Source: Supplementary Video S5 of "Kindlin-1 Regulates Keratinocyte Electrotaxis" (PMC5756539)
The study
The authors apply direct-current electric fields of physiological strength to cultured human keratinocytes, from a normal donor or from a patient with the blistering skin disease Kindler syndrome, and ask what part the adhesion protein kindlin-1 and the β1 integrins play in how the cells respond.

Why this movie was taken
To test β1 integrins directly. All cells are immortalized normal human keratinocytes (NHK) in a 200 mV/mm field. Three panels, as labelled: top, IgG control antibody; middle left, 25 µg/ml P5D2; bottom left, 50 µg/ml P5D2. P5D2 is a β1 integrin function-blocking antibody, given as a pretreatment. The black areas hold only labels. Images are greyscale transmitted light with no fluorescent marker. The field is horizontal: "-" (left) is the cathode, "+" (right) the anode. White arrowheads, added by the authors, mark pseudopods. Printed clocks run from 0 to 120 min. No scale bar is seen in the two frames checked, and the panels may differ in magnification.

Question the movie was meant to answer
Does blocking β1 integrins change the protrusions and movement of keratinocytes in an electric field, and does the dose matter?

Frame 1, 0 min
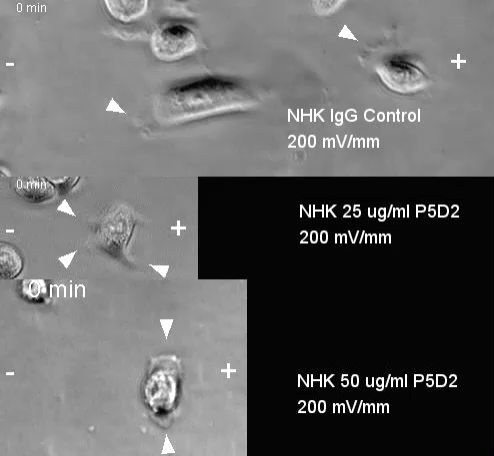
These keratinocytes crawl by pushing out thin, actin-driven lamellipodia and anchoring them to the matrix through integrins. β1 integrins pair with α subunits to bind collagen, laminin or fibronectin, and kindlin-1 and talin help activate them, linking matrix grip to actin and to signalling. In skin, a wound short-circuits the epidermal potential and creates a field with its cathode at the wound; in other work, keratinocytes in such fields migrate toward the cathode. P5D2 tests whether β1 function is needed to form, stabilise or orient the protrusions behind that response.

At the start, the cells marked in the IgG control are already asymmetric: a long cell and a more compact one each extend a faint, ragged lamella on the cathode-facing side. The marked cell at 25 µg/ml is spread but has several pseudopods, two toward the cathode and a tapering one toward the anode side. At 50 µg/ml the cell is compact, with short protrusions at opposite ends, across the field axis. Antibody-treated cells therefore still attach and protrude, perhaps through unblocked β1 or other receptors such as α6β4 and αv integrins. One frame and so few cells cannot separate an antibody effect from chance starting shape, and migration is not yet testable.

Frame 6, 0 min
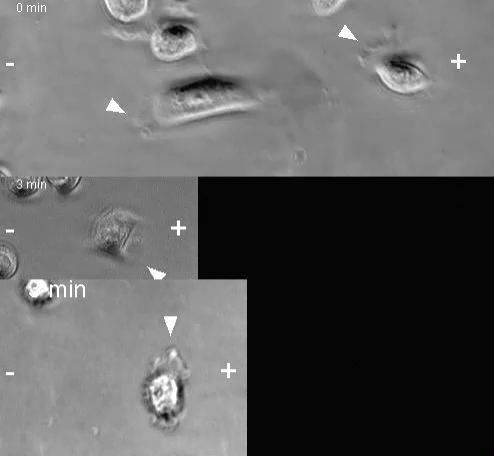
Both antibody-treated cells are remodelling their edges within minutes, so actin assembly and retraction continue despite the P5D2 pretreatment. At 25 µg/ml (clock 3 min), the cell has pulled back most of the tapering process on its anode side and its cathode-facing margin is smoother and rounder. Its thin basal process still points toward the cathode, while a small ragged protrusion has opened on its anode-facing flank. At 50 µg/ml (clock partly hidden, probably also 3 min), the cell has lengthened one protrusion across the field axis into a ragged, lumpy extension and kept a short one at the opposite end, while its body has barely moved.

Such fast turnover would fit protrusions that form but are poorly anchored, since β1 integrins normally help build the adhesions that stabilise them. Ordinary ruffling could look the same over so short a time. The control panel still reads 0 min and its cells are unchanged, so it gives no matched comparison yet, and neither direction nor dose can be judged.

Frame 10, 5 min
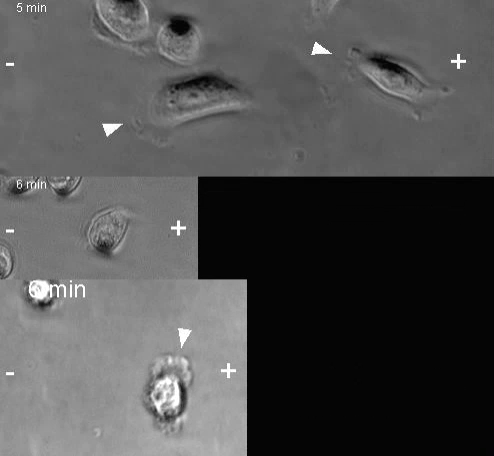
The control keratinocytes keep or rebuild a front facing the cathode, while the antibody-treated cells still turn over protrusions without holding one there. In IgG, the long cell keeps its ragged lamella on the cathode side, slightly more spread than before. The compact cell has stretched into a spindle tilted to the field, its front now nearer the cathode, with thin processes at the anode end. Those may be a rear still stuck to the matrix, but they could also be fresh protrusions.

At 25 µg/ml (clock 6 min), the cell has withdrawn its basal process and much of its spread margin, becoming a compact teardrop with a faint tail toward the anode. At 50 µg/ml, the long protrusion has shortened into a broad, ruffled cap, still across the field, and the body has hardly moved. Loss of newly made processes supports weak anchorage, probably through fewer β1 adhesions, though normal retraction remains possible. Intervals differ (5 versus 3 min), so rates and dose cannot yet be compared.

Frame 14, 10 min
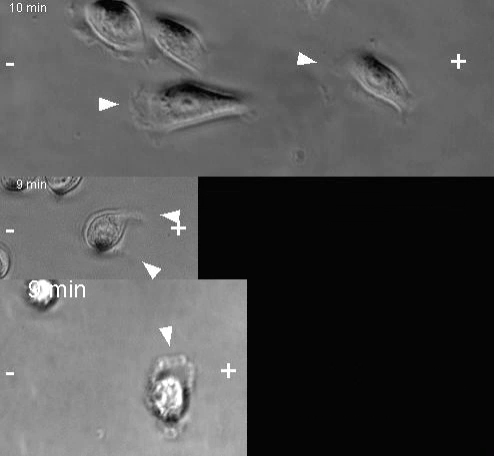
The control keratinocytes are now aligning front and rear with the field. The long cell has replaced its offset ragged lamella with a broad one across its cathode-facing end and narrowed toward the anode into a wedge. The more compact cell has withdrawn its long anode-side process, which favours a released rear over fresh protrusion there, while a faint lamella remains toward the cathode. Sustained actin assembly in front, with myosin-driven retraction behind, would explain this, though neither is labelled.

Both P5D2-treated cells (clock 9 min) still protrude but lack that arrangement. At 25 µg/ml, the faint anode-side tail has become a distinct arm and a small process appears near the cell's base, also toward the anode. The arm may be a new pseudopod or a stretched attachment, as the body has edged slightly toward the cathode. At 50 µg/ml, the cap persists across the field, now thinner and arched, and the body stays put. β1 blockade may therefore disturb where protrusions stabilise more than whether they form, but with one marked cell per dose this is tentative.

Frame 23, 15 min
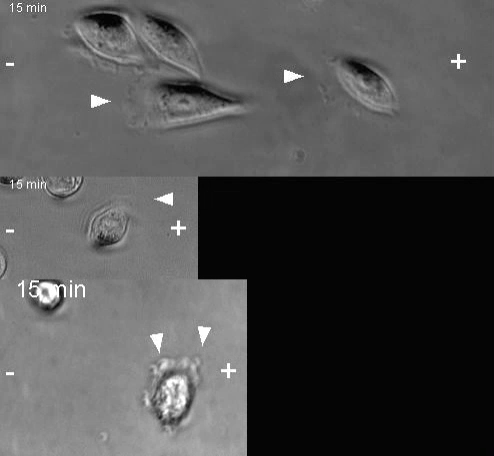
The control keratinocytes have turned their front-rear polarity into movement toward the cathode. The compact cell has shifted its whole body that way and drawn in its thin rear tip, while the long cell has advanced a thinner, flatter lamella but moved its body only slightly. Two unmarked neighbours also shift cathodeward, so the response is not confined to the marked cells. Front adhesions probably give actin traction while the rear releases.

At 25 µg/ml, the anode-side arm shortened by 12 min as a faint lamella opened beside it; by 15 min the arm was almost gone and the lamella remained, across the field and toward the anode. The body edged toward this lamella, reversing its earlier slight cathodeward shift. At 50 µg/ml, the cap has split into two lobes and the opposite process has shrunk. Its apparent anodeward shift is probably drift, since a neighbouring cell and debris move similarly.

All clocks now match: β1-blocked cells still protrude, but without a lasting cathodal front. Dose remains unresolved.

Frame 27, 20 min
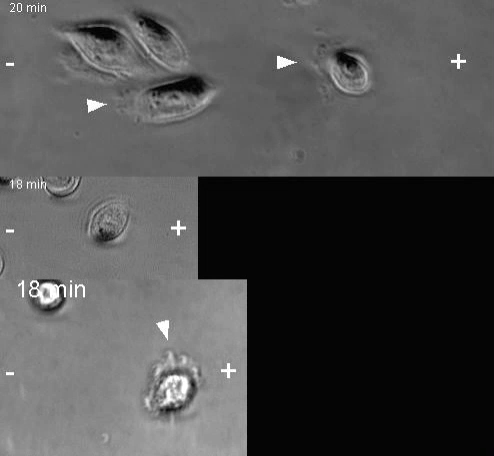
The control keratinocytes are now completing the crawling cycle, with rear release catching up with the front. The long cell, whose body had lagged, has pulled in its tapered anode-side tail and moved bodily toward the cathode behind a ragged lamella. The compact cell has rounded up and advanced again, with a broad, faint lamella on its cathode-facing side. Both unmarked neighbours also gain ground that way, one sharpening its cathodal tip. Myosin contraction and adhesion turnover at the rear probably drive the shortening.

The β1-blocked cells (clock 18 min, a shorter interval) remodel without matching progress. At 25 µg/ml, the lamella is largely withdrawn, leaving a smooth oval with no clear pseudopod. At 50 µg/ml, the two-lobed cap has become several ragged projections, the opposite process has retracted, and the body has edged toward the cap, across the field. That cell may therefore still generate some traction, but not aligned with the field.

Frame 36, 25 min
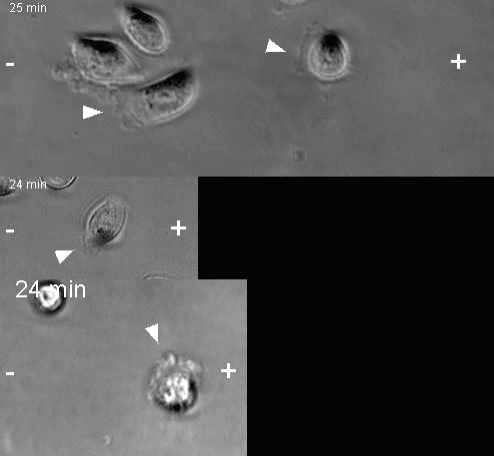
The control keratinocytes keep crawling as polarised cells, with rears retracting while cathode-facing lamellae are renewed. The long cell has pulled its pointed anode-side end into a smooth, rounded rear and widened its ragged front. The compact cell has carried its whole body cathodeward behind a thin crescent of lamella. Both unmarked neighbours also change: one travels cathodeward, while the other replaces its sharp cathodal tip with a ragged lamella.

The β1-blocked cells had slightly longer (6 versus 5 min) yet translocated much less relative to their own size. At 25 µg/ml, a thin process emerged near the cell's base, obliquely toward the cathode, by 21 min and was still faintly present at 24. This cell can therefore still protrude cathodeward, but its slight body shift resembles a neighbour's and may be drift. At 50 µg/ml, the projections merged into a ruffled cap, then broke into rounded lumps. These could be poorly anchored ruffles or blebs. Weak traction is a likely explanation, though adhesions are not visible.

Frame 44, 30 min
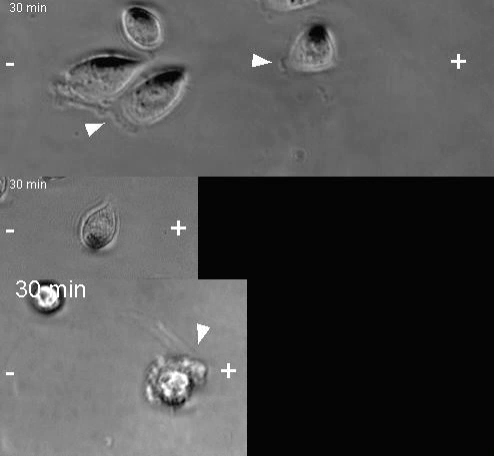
The control keratinocytes keep moving toward the cathode while remodelling their lamellae. The compact cell advances by roughly a third of its width, and its thin crescent narrows to a small pseudopod at the cathodal corner. The long cell pulls its rear forward modestly as its broad ragged lamella shrinks to a band along its margin. Its unmarked neighbour mainly slides across the field to lie alongside it, so crowding may limit that lamella, and not every control move follows the field.

At 25 µg/ml, the basal process is gone by 27 min and the opposite end tapers to a point, yet the body shifts cathodeward. After allowing for the much smaller drift of a nearby speck, the gain is about an eighth of a width. This is slow crawling rather than drift alone; partial β1 function or other integrins could supply the grip. At 50 µg/ml, protrusions stand on both sides of the cap by 27 min, one facing each electrode, then the anode-facing lobe dominates at 30 while the body stays put. Protrusion without traction remains the best reading there, and the contrast hints at a dose effect, from one marked cell each.

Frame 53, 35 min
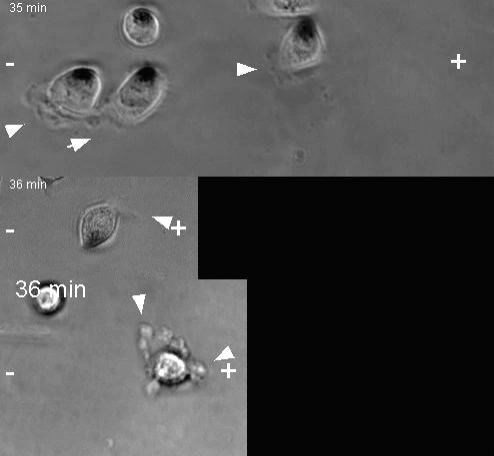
The control keratinocytes again pair rear retraction with cathodal protrusion. The long cell and its neighbour both draw in their tapered anode-side ends and become shorter and rounder. The neighbour, now also marked, moves well cathodeward behind a broad ragged lamella, while the long cell keeps a smaller pseudopod beside it. The compact cell advances by about a quarter of its width as its small pseudopod widens into a faint lamella. One small oval cell above the pair rounds up without advancing, so the response is not uniform.

The β1-blocked cells (clock 36 min) protrude again, but mostly off target. At 25 µg/ml, a faint lamella appears toward the anode at 33 min and narrows to a thin process by 36, while the body stays put. At 50 µg/ml, lumpy projections extend across the field, with others toward the anode and at the base. By 36 min its body has shifted across the field by about a third of its width while nearby debris stays put, so I would soften my "protrusion without traction" reading: some grip probably remains, but misdirected.

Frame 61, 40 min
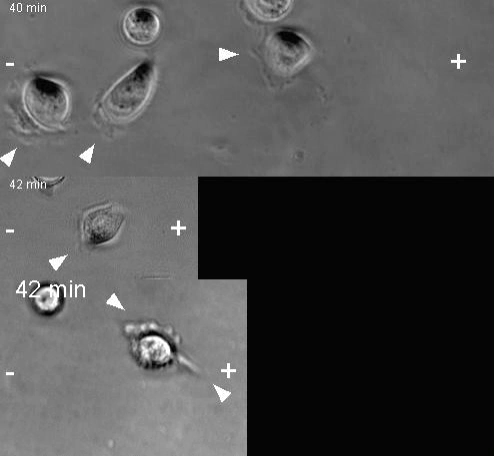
The 50 µg/ml cell (clock 42 min) now shows real grip and a cathodal component to its movement. Its body shifts by roughly half a width toward the cathode and about as far across the field, behind a lumpy cap, while the round neighbour stays put. The anode-facing lobe stretches by 39 min, then becomes a thin, straight tail whose tip remains near the lobe's former site. This marked pseudopod therefore now behaves more like a tethered rear, probably held by residual β1 or other integrins. This weakens my earlier reading of misdirected grip and the hinted dose effect.

At 25 µg/ml, the thin anodal process broadens into the margin and the cell spreads slightly that way, with only a faint extension at its cathodal base and little net travel.

Among controls (clock 40 min), the neighbour leads by over half its width, while the long cell re-elongates: its front advances but its tapered anodal end stays anchored. The compact cell also advances behind a broad lamella, but the small oval cell remains stationary.

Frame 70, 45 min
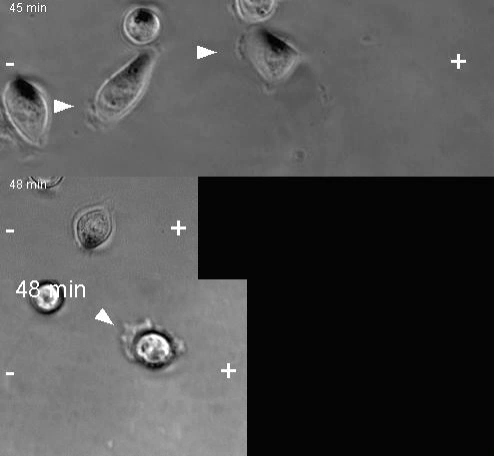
The 50 µg/ml cell has freed its tethered anode-side tail without converting that into lasting travel. By clock 45 min the straight tail has collapsed to a lumpy stub, as if its distal anchor released, and the body edges toward the cathode. By 48 min it is back near its 42 min position. Ragged projections now cover its cathode-facing shoulder, so protrusion is better oriented, but those contacts probably cannot hold the forward step.

The 25 µg/ml cell withdraws its angular anode-side corner and shifts cathodeward by about a fifth of its width over 6 min, more than its neighbour. It again crawls slowly, with no large lamella, though a faint thin process remains at its anode-side corner.

Controls (45 min) still go further in 5 min: the neighbour advances about half a width, reaching the edge of view, and the compact cell about a third, pulling its anode-side end into a point. The long cell stretches more than it travels: its front advances while its rear tip also draws out, toward the stationary small cell, and a faint process now bridges the gap. That contact may hold the rear back.

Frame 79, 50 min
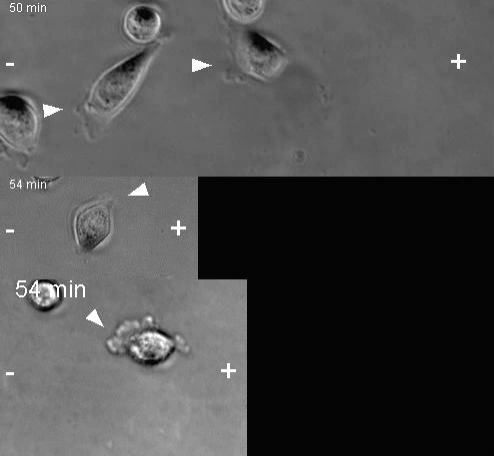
The 50 µg/ml cell now protrudes strongly toward the cathode but gains almost no ground. From 48 to 54 min its ragged cathode-side projections swell into a row of rounded lobes and lengthen in that direction, while the anode-side stub also extends. The body elongates along the field but barely shifts, and part of that resembles its neighbour's small drift. Lobes this rounded look more like pressure-driven blebs than flat, anchored lamellae, so orientation toward the field may survive β1 blockade while traction fails.

The 25 µg/ml cell has paused its slow crawl: a faint process, now marked, persists at its anode-side corner and the body stays put.

Controls (50 min) keep traction. The compact cell pulls in its anode-side point by over a third of its width and spreads a broad, ragged cathodal lamella. The neighbour is leaving the view, and a round cell above the compact one also moves cathodeward. The long cell is pulled out at both ends: it pushes out a new hooked lamella while its rear lengthens further into a thin tail lying against the small cell, probably gripping it or the matrix beside it.

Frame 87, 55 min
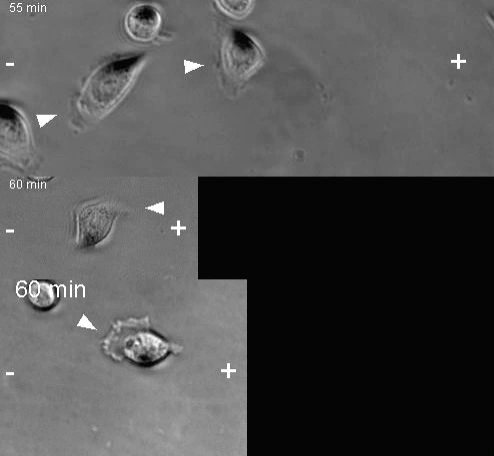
The 50 µg/ml cell is remodelling its separate lobes into a continuous cathode-facing lamella. By 57 min the lobes spread along that side, and by 60 min they merge into a flatter sheet with a ragged edge as the anode-side stub thins. This makes actin-based protrusion likelier than the blebs I favoured, though blebs could have come first. The body gains only about a tenth of its width, little more than its neighbour's shift, so a polarised front still yields little traction.

The 25 µg/ml cell puts out a small marked process at its cathodal base by 57 min but loses it by 60, while its anode-side corner broadens and lengthens. Its body stays put, so competing protrusions persist.

In the control (55 min), the long cell finally releases its tail and shortens toward the cathode. A thin process remains beside the small cell, perhaps that cell's own or a remnant left behind. The compact cell advances about half a width.

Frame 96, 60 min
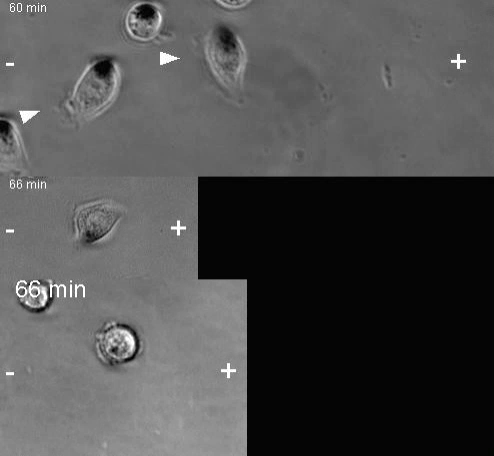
The 50 µg/ml cell finally turns its cathode-facing front into a real step. By 63 min it loses its anode-side stub and rounds up, drawing the broad sheet down to a small ragged fringe. By 66 min the body has shifted roughly half its diameter cathodeward, after allowing for the smaller drift of its neighbour and debris. The front edge barely advances beyond that drift while the rear closes in, so front contacts probably held as the rear released and the cell contracted. That corrects my view that this front yielded little traction. Rounding also suggests weak spreading adhesion, though contraction alone could cause it.

The 25 µg/ml cell still protrudes toward the anode: its marked process sharpens by 63 min, then shortens into a broader corner by 66, and the body stays put.

In the control (60 min), the long cell draws its pointed rear into a rounded end and advances about a third of its width. The compact cell moves slightly more while elongating across the field. The thin process by the stationary small cell persists.

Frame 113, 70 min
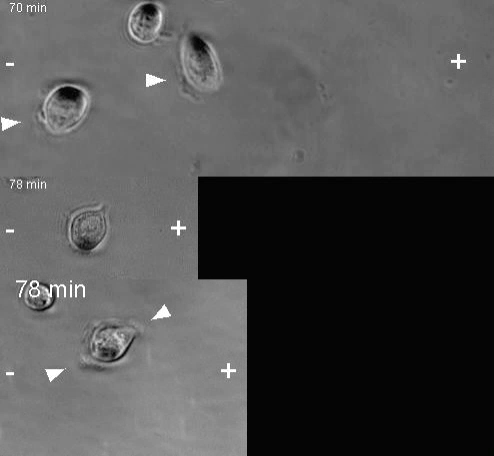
The rounded 50 µg/ml cell is spreading again, so its rounding was temporary; that favours transient contraction over lasting loss of spreading adhesion. A ragged cathode-side fringe widens by 72 min and becomes a sheet at the cathodal base by 75, but a tapering anode-side process also grows out by 78. The body moves only about a fifth of its width cathodeward. Residual β1 or other integrins probably support spreading without suppressing the competing process.

The 25 µg/ml cell withdraws its broad anode-side corner by 69 min and shifts cathodeward by about a seventh of its width, well beyond the slight drift of a nearby speck. This is again mostly rear retraction, and a short curved process remains at the anode-side edge.

In 10 rather than 12 min, both marked controls advance over half a width. Each spreads a ragged lamella by 65 min, then draws it down to a small remnant by 70 as the body moves up, so in controls lamella withdrawal accompanies lasting progress.

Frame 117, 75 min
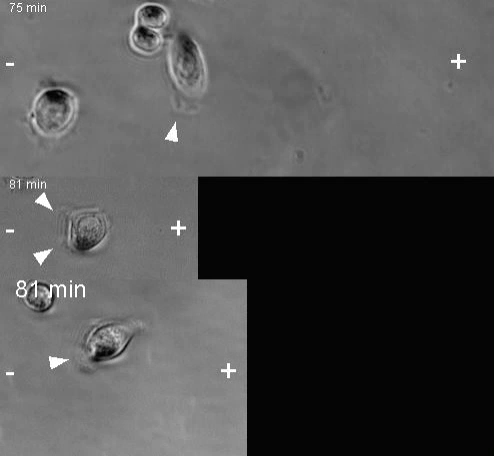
The small rounded control cell has apparently divided. Where one oval body stood at 70 min, two smaller bodies now sit pressed together with a deep cleft between them, and together they roughly match its volume; a second cell arriving so fast is less likely. I would therefore revise my view of this cell as unresponsive: its rounding and stalled migration probably reflected mitosis. In other cells, mitotic entry degrades kindlins and dismantles most focal adhesions, which lets the cell round up [PMC9106588].

Both marked controls keep moving cathodeward, by about a quarter to a third of a width. The compact cell does so even as its ragged lamella shifts to its base, across the field, so body travel need not follow the largest visible protrusion.

Over 3 min, the 25 µg/ml cell loses its curved anode-side process and puts out faint, small pseudopods at the corners of its cathodal side without moving its body. At 50 µg/ml, the cell stretches between its ragged cathodal sheet and persistent anode-side tail, advancing only slightly, so a tethered rear probably limits it.

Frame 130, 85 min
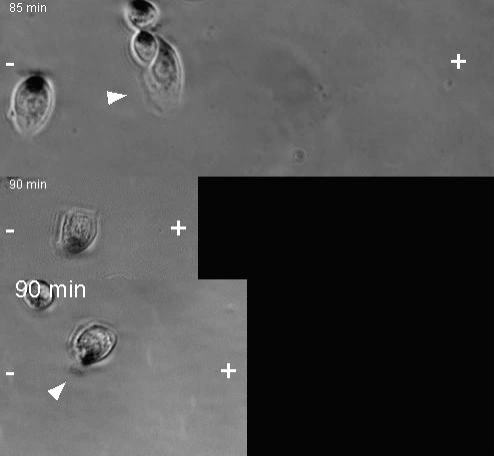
The 50 µg/ml cell repeats its stop-and-step cycle. Its anode-side tail thins through 87 min while the tip stays nearly fixed and the body creeps cathodeward, which supports a tethered rear. By 90 min the tail is gone, the cell has rounded, and its cathodal sheet has shrunk to a small basal process. It gains about a third of its width, with almost no neighbour drift, so residual adhesions probably hold well enough for contraction to free the rear.

The 25 µg/ml cell advances about a quarter-width. It forms a brief basal pseudopod at 87 min, then draws in its pointed anode-side corner. The parallel fringes along its cathodal side are probably optical rather than a lamella.

In a similar interval (10 versus 9 min), both leading controls travel about half a width or more. The compact cell rebuilds a lamella on its basal and cathodal sides, while the long cell nears the edge of view. The paired small cells pull apart, leaving a narrow contact, and one elongates against the compact cell, which supports division and post-mitotic respreading.

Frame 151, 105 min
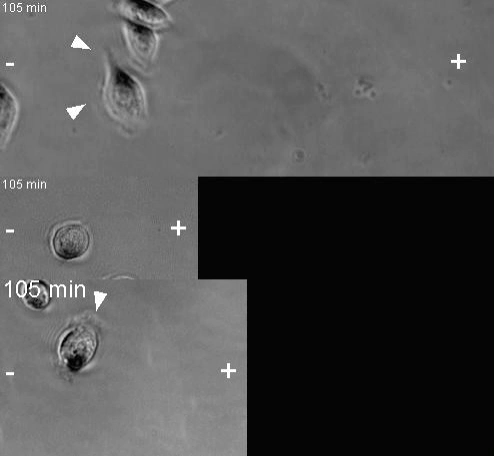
The control keratinocytes keep converting short-lived lamellae into steady travel. Over 20 min the compact cell moves about one width cathodeward while also sliding across the field. Broad lamellae at its base and cathodal side are drawn in by 95 min, then two pseudopods appear at opposite corners of its cathodal side. It has also parted from the paired small cells, which flatten and become angular, consistent with post-mitotic respreading. The long cell keeps pace as it leaves the view.

Over 15 min the 25 µg/ml cell gradually gives up its spread shape: corners at 93 min, a teardrop by 96, a smooth sphere by 105, with only a small cathodal shift, under a fifth of its width. Weak β1 adhesion could explain this, but so could mitotic rounding or a pause like that at 18 min.

The 50 µg/ml cell gains about a third of its width after drift correction, mostly by 99 min. It then slows as a ragged cap grows across the field, so residual β1 or other integrins probably provide traction only intermittently. Its greater progress still argues against a simple dose effect.

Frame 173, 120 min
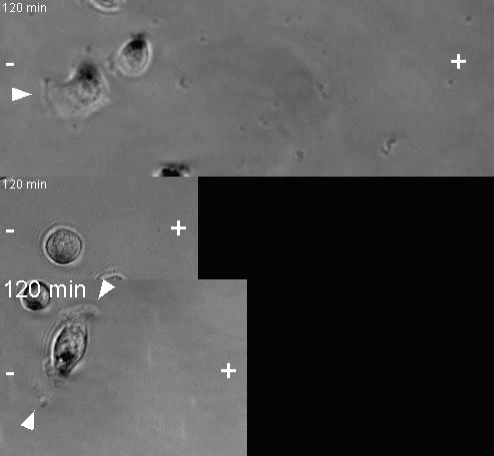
The control keratinocyte keeps coupling protrusion to travel until the end. The once compact cell, now broad and flat, moves about three-quarters of a width cathodeward in 15 min. It spreads ragged lamellae by 115 min and a wide cathodal fan by 120 as its body follows, probably because front adhesions hold while the rear releases. The paired small cells separate fully: one leaves cathodeward, while the other rounds up and moves mainly across the field.

The 25 µg/ml cell stays a smooth sphere without pseudopods, yet it shifts cathodeward by about a sixth of its width while a nearby speck barely moves. A rounded neighbour moves a similar distance, so both may be loosely attached and nudged along passively, though slow creeping is possible. Rounding this prolonged fits poorly with a brief pause like that at 18 min; weak adhesion or mitosis remains possible, though no cleavage appears.

The 50 µg/ml cell elongates across the field between a thin, arched cap and a basal pseudopod that comes and goes, with a distant marked tip at 120 min. It gains only about a sixth of a width cathodeward beyond its neighbour's slight drift.

Overall, β1 blockade seems to impair stable, productive cathodal protrusion more than protrusion itself; one marked cell per dose cannot settle dose dependence.

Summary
Keratinocytes crawl by extending actin-driven lamellipodia, gripping the matrix through integrins and releasing the rear; in other work, electric fields bias this cycle toward the cathode [PMC4437307]. The IgG control cells were already asymmetric at 0 min and moving cathodeward by 15-20 min, repeatedly renewing cathodal lamellae and drawing in their rears. The originally compact cell kept a nearly constant pace, about a third of its width every 5 min, and travelled between six and seven widths by 120 min. The long cell stretched between a small rounded cell and its own front at 45-50 min, then released its rear and left the view by about 115 min.

The β1-blocked cells kept protruding, but often across the field or toward the anode. The 25 µg/ml cell crept about one width, allowing for slow drift, and rounded into a sphere by 105 min. The 50 µg/ml cell made little cathodal progress until about 36 min, then advanced in stop-and-step cycles (36-42, 60-66, 84-90 min), ending roughly two to two and a half widths cathodeward.

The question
Partly. With β1 blocked, cells protrude in several or off-axis directions and travel less, relative to their own width, than controls: compare the panels at 18/20, 42/40 and 120 min. Both blocked cells nevertheless end nearer the cathode, so blockade seems to weaken stable fronts and efficient travel rather than abolish the directional response. A dose effect is not shown: the 50 µg/ml cell moved further than the 25 µg/ml cell, but the latter's rounding confounds this. There is one marked cell per dose, starting shapes differ, and no panel here lacks a field. In a companion movie, untreated keratinocytes without a field wander in turning paths, but none had P5D2, so the cathodal bias of blocked cells could partly be chance.

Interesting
First, the 50 µg/ml cell gained most of its ground after about 36 min. Antibody loss, integrin recycling or compensation by other integrins could explain it. Confidence is high for the delay in this cell, low for the cause. Track many cells with P5D2 maintained or washed out, measure surface β1, and block αv or α6β4 as well.

Second, an anode-side process became a straight tail (42 min), and a later tail disappeared as the body stepped forward (84-90 min). Rear release may limit travel as much as front grip. Confidence is moderate; image paxillin and traction forces, and inhibit myosin.

Third, a small control cell moved cathodeward, then stalled, rounded and apparently divided by 75 min, and its daughters respread. Mitosis may suspend the field response; in other cells kindlins are degraded and focal adhesions dismantled at mitotic entry [PMC9106588], which would link it to the pathway tested here. Division is likely; suspension is tentative from one cell. Follow cell-cycle reporters in many cells, including the rounded 25 µg/ml type, with a DNA stain to separate mitosis from detachment.

